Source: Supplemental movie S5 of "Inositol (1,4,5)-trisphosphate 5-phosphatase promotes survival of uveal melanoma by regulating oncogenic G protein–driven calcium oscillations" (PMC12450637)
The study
The authors examine INPP5A, an enzyme that degrades the calcium-releasing messenger IP3, in human uveal melanoma cells, and use live imaging to follow calcium in single cells. Most uveal melanomas carry activating mutations in the G proteins GNAQ or GNA11; some cell lines carry mutant BRAF instead.

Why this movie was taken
It films OCM-1A cells (BRAF-V600E), for comparison with GNAQ/11-mutant lines. No drug is listed for this movie. Cells are loaded with the dye Oregon Green 488 BAPTA-1 AM (shown in grey, brighter when cytoplasmic calcium rises). Single panel, widefield fluorescence, 10X objective, room temperature. Images were taken every 10 s; the file may contain repeated frames. No clock or scale bar is visible in the frames supplied.

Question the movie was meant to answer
How does cytoplasmic calcium in individual cells behave over time in this line?

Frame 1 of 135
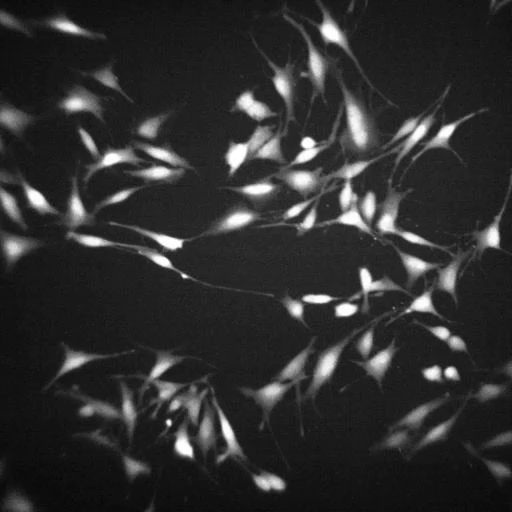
These are probably OCM-1A uveal melanoma cells, whose BRAF-V600E drives MAPK signalling without requiring the constitutive Gq input found in GNAQ/11-mutant lines. When Gq is active, phospholipase Cβ cuts PIP2 into diacylglycerol and IP3; IP3 opens receptors on the endoplasmic reticulum and releases calcium into the cytoplasm. INPP5A ends that message by removing IP3's 5-phosphate, while SERCA and plasma-membrane pumps clear the calcium. With no drug listed, the movie asks whether these cells hold calcium steady or fire spontaneous transients, alone or with their neighbours.

The cells are adherent and sparsely spread, mostly spindle-shaped or stellate, and many reach toward neighbours with long, thin processes. A few are rounded, including close pairs that may be recently divided daughters, though rounding can also mean poor attachment or stress. Every cell retains enough dye to be seen at rest, as expected for a high-affinity indicator. Cell bodies outshine processes, and compact cells outshine flat ones, but OGB-1 is not ratiometric and widefield light sums through thickness, so these differences may reflect cell depth and dye loading as much as calcium. One frame therefore cannot identify an active cell; only a change in a cell's own brightness over time can.

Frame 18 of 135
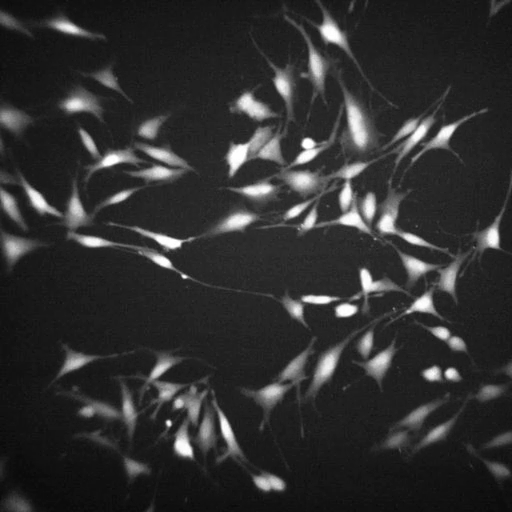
The cells hold cytoplasmic calcium without any regenerative release: no soma flashes and decays, and no rise passes between touching neighbours. Leak and any small releases are therefore probably being balanced by SERCA and plasma-membrane pumps, with too little IP3 to set off regenerative release from the endoplasmic reticulum. That would fit a line without a constitutive Gq drive, but IP3 itself is not measured. The interval covers only about two minutes, because every third frame repeats an image, so infrequent firing is not excluded. Brief transients could fall between 10 s samples, and rises could be hidden in the brightest cells, which already reach the top of the recorded range.

The cells are not inert. The compact two-lobed pair at the edge of the central cluster pushes a ragged, thin sheet and fine processes out from its free side, and a few thin processes elsewhere shift slightly, while most cells keep their shape and contacts. This is probably actin-driven protrusion, and it proceeds without an obvious cell-wide calcium rise.

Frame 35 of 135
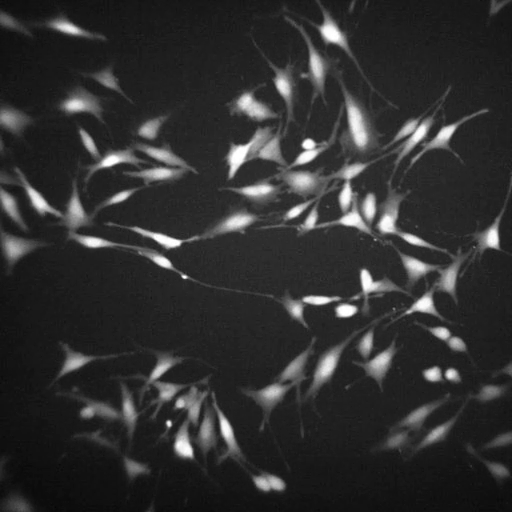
The cells still fire no calcium transients: no soma brightens and then recovers, and no rise passes along the chains of touching cells. That extends the quiet period to nearly four minutes. It makes frequent, population-wide oscillation less likely, but rare transients or ones shorter than the 10 s sampling remain possible. The quiet suggests that IP3 production stays below what its receptors need for regenerative release, whether because Gq input is low, IP3 is degraded quickly, or both; the movie cannot separate these. Most somas are now slightly dimmer than at the start, by about 7% at the median, and slow dye loss or bleaching explains so general a decline better than falling calcium.

The two-lobed cell or pair beside the central cluster keeps spreading a thin, ragged sheet from its free side while dimming about as much as the rest, so the cell is probably flattening and its dimming says nothing separate about calcium. The bright spindle at the edge of the gap starts to draw in its blunt front end, probably by actomyosin contraction. The long process bridging the gap stays intact, and its bright bead barely moves, so there is no sign of cargo or a calcium wave travelling along it.

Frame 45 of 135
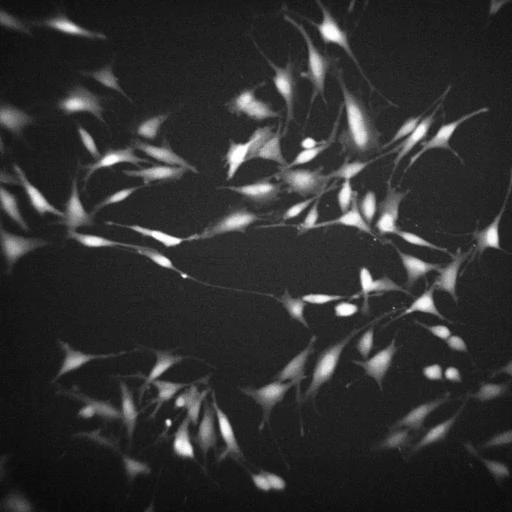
The cells still show no calcium transient over roughly another 65 s, or just under five minutes in total. No soma brightens and recovers, and none climbs slowly, so calcium entry and leak are not outrunning clearance. Most somas go on dimming by a few per cent, which fits slow loss of working dye. OGB-1 binds calcium tightly and is probably partly occupied at rest, so a large release should show in the dimmer, flatter cells, which are furthest from saturation, and they do not flash either. The dye also buffers calcium, however, and could blunt small or local releases.

The ragged two-lobed cell or pair beside the central cluster keeps its thin, irregular sheet but barely extends it, so its flattening has probably slowed. The bright spindle at the gap continues to pull in its front end, which now tapers where it was blunt. The rounded pairs stay compact and do not spread, but this interval is too short to tell recent daughters from poorly attached cells. The long bridging process remains intact.

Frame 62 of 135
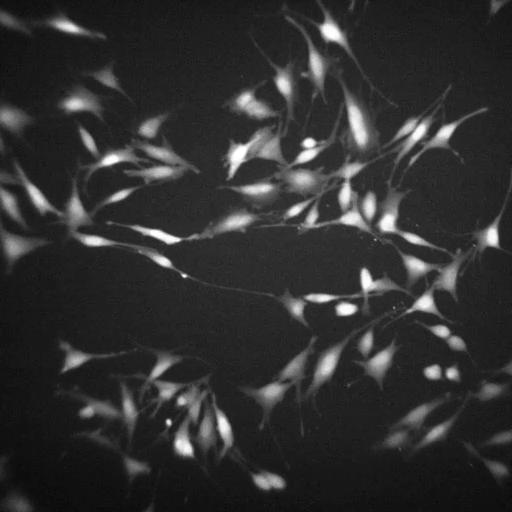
The cells remain free of calcium transients. Over roughly another two minutes, or nearly seven in total, no soma flashes and recovers, and no rise passes between touching neighbours. Synchronous or frequent slow oscillation now looks unlikely in this field. The silence does not show that the release machinery is missing: the stores could be full and the IP3 receptors ready but lacking enough IP3, and only an agonist or store-release challenge would test that.

Cells shorten their processes without a cell-wide calcium rise. In the lower cluster, an elongated bright cell gives up its tapered extension toward the touching rounded pair: its forked end collapses to a single short foot and its body becomes shorter and rounder within about two minutes. A stellate cell at the edge of the same cluster finishes drawing in its short lower process while keeping the long one toward its neighbour. Both are probably local loss of adhesion followed by actomyosin contraction, and local calcium signals at such edges could be too small or brief to see here. The long bridging process stays intact.

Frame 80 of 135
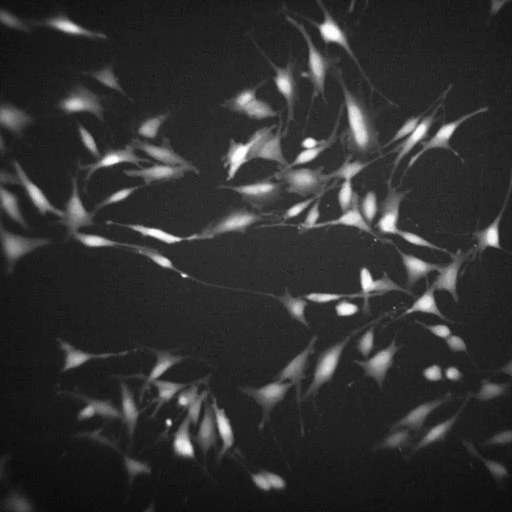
The cells fire no calcium transients for another two minutes, or nearly nine in total. No soma flashes and recovers, and no touching neighbours brighten in sequence. The baseline is not flat, however: nearly every soma drifts slowly down, to about 83% of its starting brightness at the median, while the cell-free gap brightens slightly. Bleaching or dye leaving the cells for the medium probably explains a decline shared by the whole field, and it argues against slow calcium overload. The quiet fits low Gq input, but it is not a signature of it: a cell with constant Gq drive could also look quiet if INPP5A destroyed IP3 as fast as it was made, so only comparison with the GNAQ/11-mutant lines gives this silence meaning.

The elongated cell in the lower cluster that lost its tapered extension now throws out small, rounded knobs along its free side, which appear and change shape within tens of seconds. They are probably blebs, formed where cortical tension in the newly shortened cell pushes membrane off its actin. In the central cluster, a faint, thin sheet broadens beneath a spindle cell, probably a lamella advancing. The rounded pairs still do not spread, and the bridging process stays intact.

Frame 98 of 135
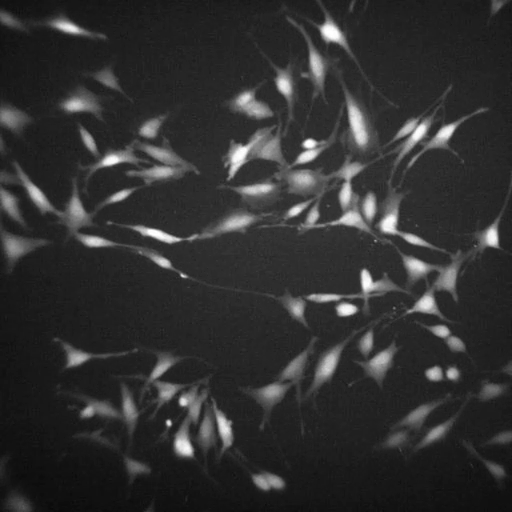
The cells still show no calcium transient. Over roughly another two minutes, or just under 11 in total, no soma clearly flashes and recovers, and touching neighbours do not brighten in sequence; the slow, general dimming continues. In other non-excitable cells, IP3-driven whole-cell transients often last tens of seconds, so frequent ones should have appeared in some of these dozens of cells. Spontaneous firing is therefore probably rare here, though isolated short transients could still be missed.

Some cells continue to change shape through this calcium quiet. The two-lobed cell or pair beside the central cluster withdraws the pointed process it had held toward its neighbours, leaving that lobe blunt. The spindle cell lying above the bright compact cell in the gap becomes slightly slimmer and more drawn out along its process, probably as actomyosin tension and adhesion redistribute its cytoplasm. In the lower cluster, the shortened elongated cell still carries a bleb-like knob on its free side, and the thin sheet beneath a spindle in the central cluster grows broader and more even. The separate rounded pair neither spreads nor moves measurably apart, leaving its origin unresolved.

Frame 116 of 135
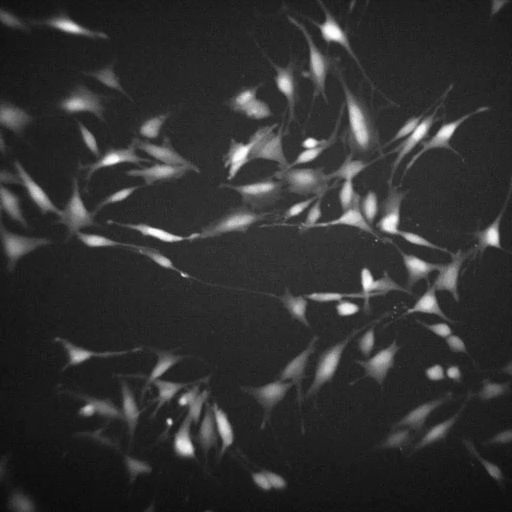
The cells still fire no cell-filling calcium transient, now for nearly 13 minutes, and no rise passes between touching neighbours. Release large enough to fill a cell is rare or absent here, probably because IP3 stays below the level needed for regenerative release. Why IP3 would stay low remains open.

Two cells brighten, and in both a shape change explains it. A small rounded cell in the lower cluster reels in a round bulb at its side; within one 10 s step the bulb joins the soma and the soma's peak brightens by about a quarter, but soma and bulb together give out no more light than before. That points to cytoplasm and its dye being drawn into the soma rather than a calcium release. At the far edge of the field, a cell narrows and thickens over a minute or more, so its centre brightens while its summed light hardly changes. The shortened elongated cell in the lower cluster smooths its side margin, suggesting that its blebs were drawn back in as cortical actin and myosin re-formed beneath the membrane. The separate rounded pair neither spreads nor separates.

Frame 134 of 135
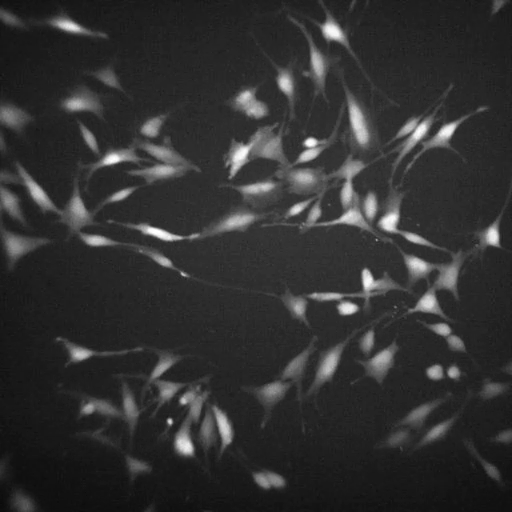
The cells end the movie as quiet as they began, with no cell-filling calcium transient over nearly 15 minutes and no rise passing between touching neighbours. Their dye signal has nonetheless fallen to about 70% of its starting level at the median, and every soma followed is dimmer, which probably reflects bleaching or dye loss. For this probable OCM-1A field, the answer is an absence of spiking: entry and leak do not outrun clearance, and cell-filling release is rare or absent. Low IP3 production remains a reasonable guess, but this movie measures neither IP3 nor INPP5A activity, so the cause must come from comparison with the GNAQ/11-mutant lines and from perturbing the enzyme.

The small rounded cell that took in its bulb loses its extra brightness within about a minute and puts out fine pointed processes again, as its cytoplasm spreads back out. The two-lobed cell or pair beside the central cluster narrows further and its lobes become more distinct, so the flattening suggested earlier has not led to full spreading; contraction of the actin cortex fits better. The separate rounded pair still neither spreads nor merges, and the long bridging process remains intact.

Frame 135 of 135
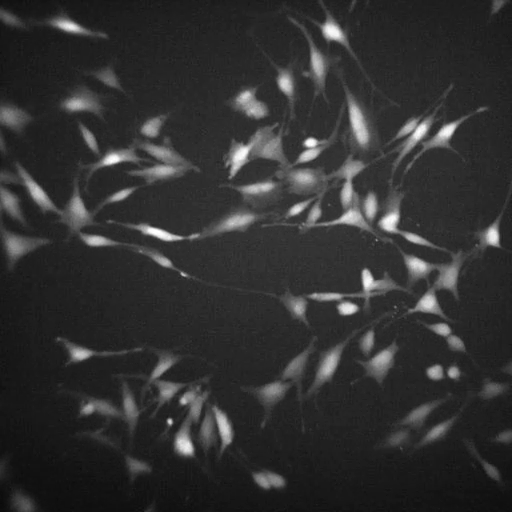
The cells show no visible change in cytoplasmic calcium or shape over this last step of 10 s. Every soma keeps its brightness to within a few per cent, including those in the crowded central cluster, and processes and cell contacts stay in place. The interval adds almost no new evidence, since a single step can only rule out a large rise that is present when the image is taken.

The stillness does fit the slow pace of most edge remodelling seen earlier, which needed minutes to become visible; only blebbing and the intake of a side bulb went faster. The movie's answer is therefore unchanged: these probable OCM-1A cells fire no cell-filling calcium transient in about 15 minutes, on a dye signal that slowly fades. Brief or local release could still have been missed, and whether the quiet reflects low IP3 production or rapid IP3 breakdown remains untested here.

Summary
These probable OCM-1A cells control cytoplasmic calcium by balancing leak, entry and IP3-gated release against clearance by SERCA and plasma-membrane pumps. INPP5A limits the release arm by degrading IP3. Over about 15 minutes (every third frame repeats an image), none of 78 somas followed through every image gives a transient that a shape change does not explain, and no rise spreads between touching neighbours. The baseline slowly falls: every soma ends dimmer, at about 70% of its starting brightness at the median, while the cell-free gap brightens slightly. Bleaching or dye leaving the cells explains this better than falling calcium.

The cells meanwhile keep remodelling, probably through actin, myosin and adhesion turnover. A two-lobed cell or pair spreads a thin sheet by about 4 min, then draws in a process by 11 min and narrows. By 7 min a stellate cell in the lower cluster has withdrawn its short process and an elongated cell its tapered extension; the latter blebs from about 7.5 min. A small rounded cell takes in a side bulb at about 12.5 min. The thin bridging process survives to the end.

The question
Answered for this field. Cytoplasmic calcium in individual cells shows no cell-filling transient and no coordinated activity. Two local rises above 10% stand out; a cell is narrowing in one and taking in a bulb in the other, and neither clearly adds light overall. In the sister movie of GNAQ-mutant MP46 cells, analysed the same way over its first 15 minutes, nearly half of the somas (58 of 126) rise by more than 15%, so spiking of that kind would have been seen here. MP46 cells dim by a similar amount, so the fading is not special to this line. After the GNAQ/11 inhibitor, fewer MP46 cells fire (21 of 92), which fits Gq driving much of that spiking. Releases shorter than 10 s, local releases, and rises in cells already at the top of the recorded range could still be missed. The movie measures neither IP3 nor INPP5A. In other work, loss of INPP5A raised IP3 in GNAQ/11-mutant cells but hardly in wild-type ones, pointing to low IP3 synthesis in the latter (PMC10965444); that is a likely cause here, not one shown. The line's identity is likely rather than certain.

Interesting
1. Cells retract and reshape processes without a visible cell-wide calcium rise. Besides the lower-cluster cells, the bright spindle at the edge of the gap pulls in its blunt front and shifts its soma back throughout the movie. The shape changes are clear; calcium independence is uncertain, since local signals could be missed. Test with fast membrane-targeted calcium imaging, BAPTA loading and ROCK inhibition.

2. One cell mimics a calcium flash. When the small rounded cell takes in its bulb, its peak brightens by about a quarter in 10 s and fades over about a minute, yet the soma gains about as much light as the bulb loses. Redistribution of dye is likely, though a small simultaneous calcium rise is not excluded. Test with a ratiometric indicator or a calcium-insensitive volume dye.

3. The isolated rounded pair neither spreads nor separates throughout. The two could be recently divided daughters slow to re-adhere, or stressed cells. The persistence is clear; the origin is a guess. Test with longer imaging, a DNA label, and viability and caspase markers.

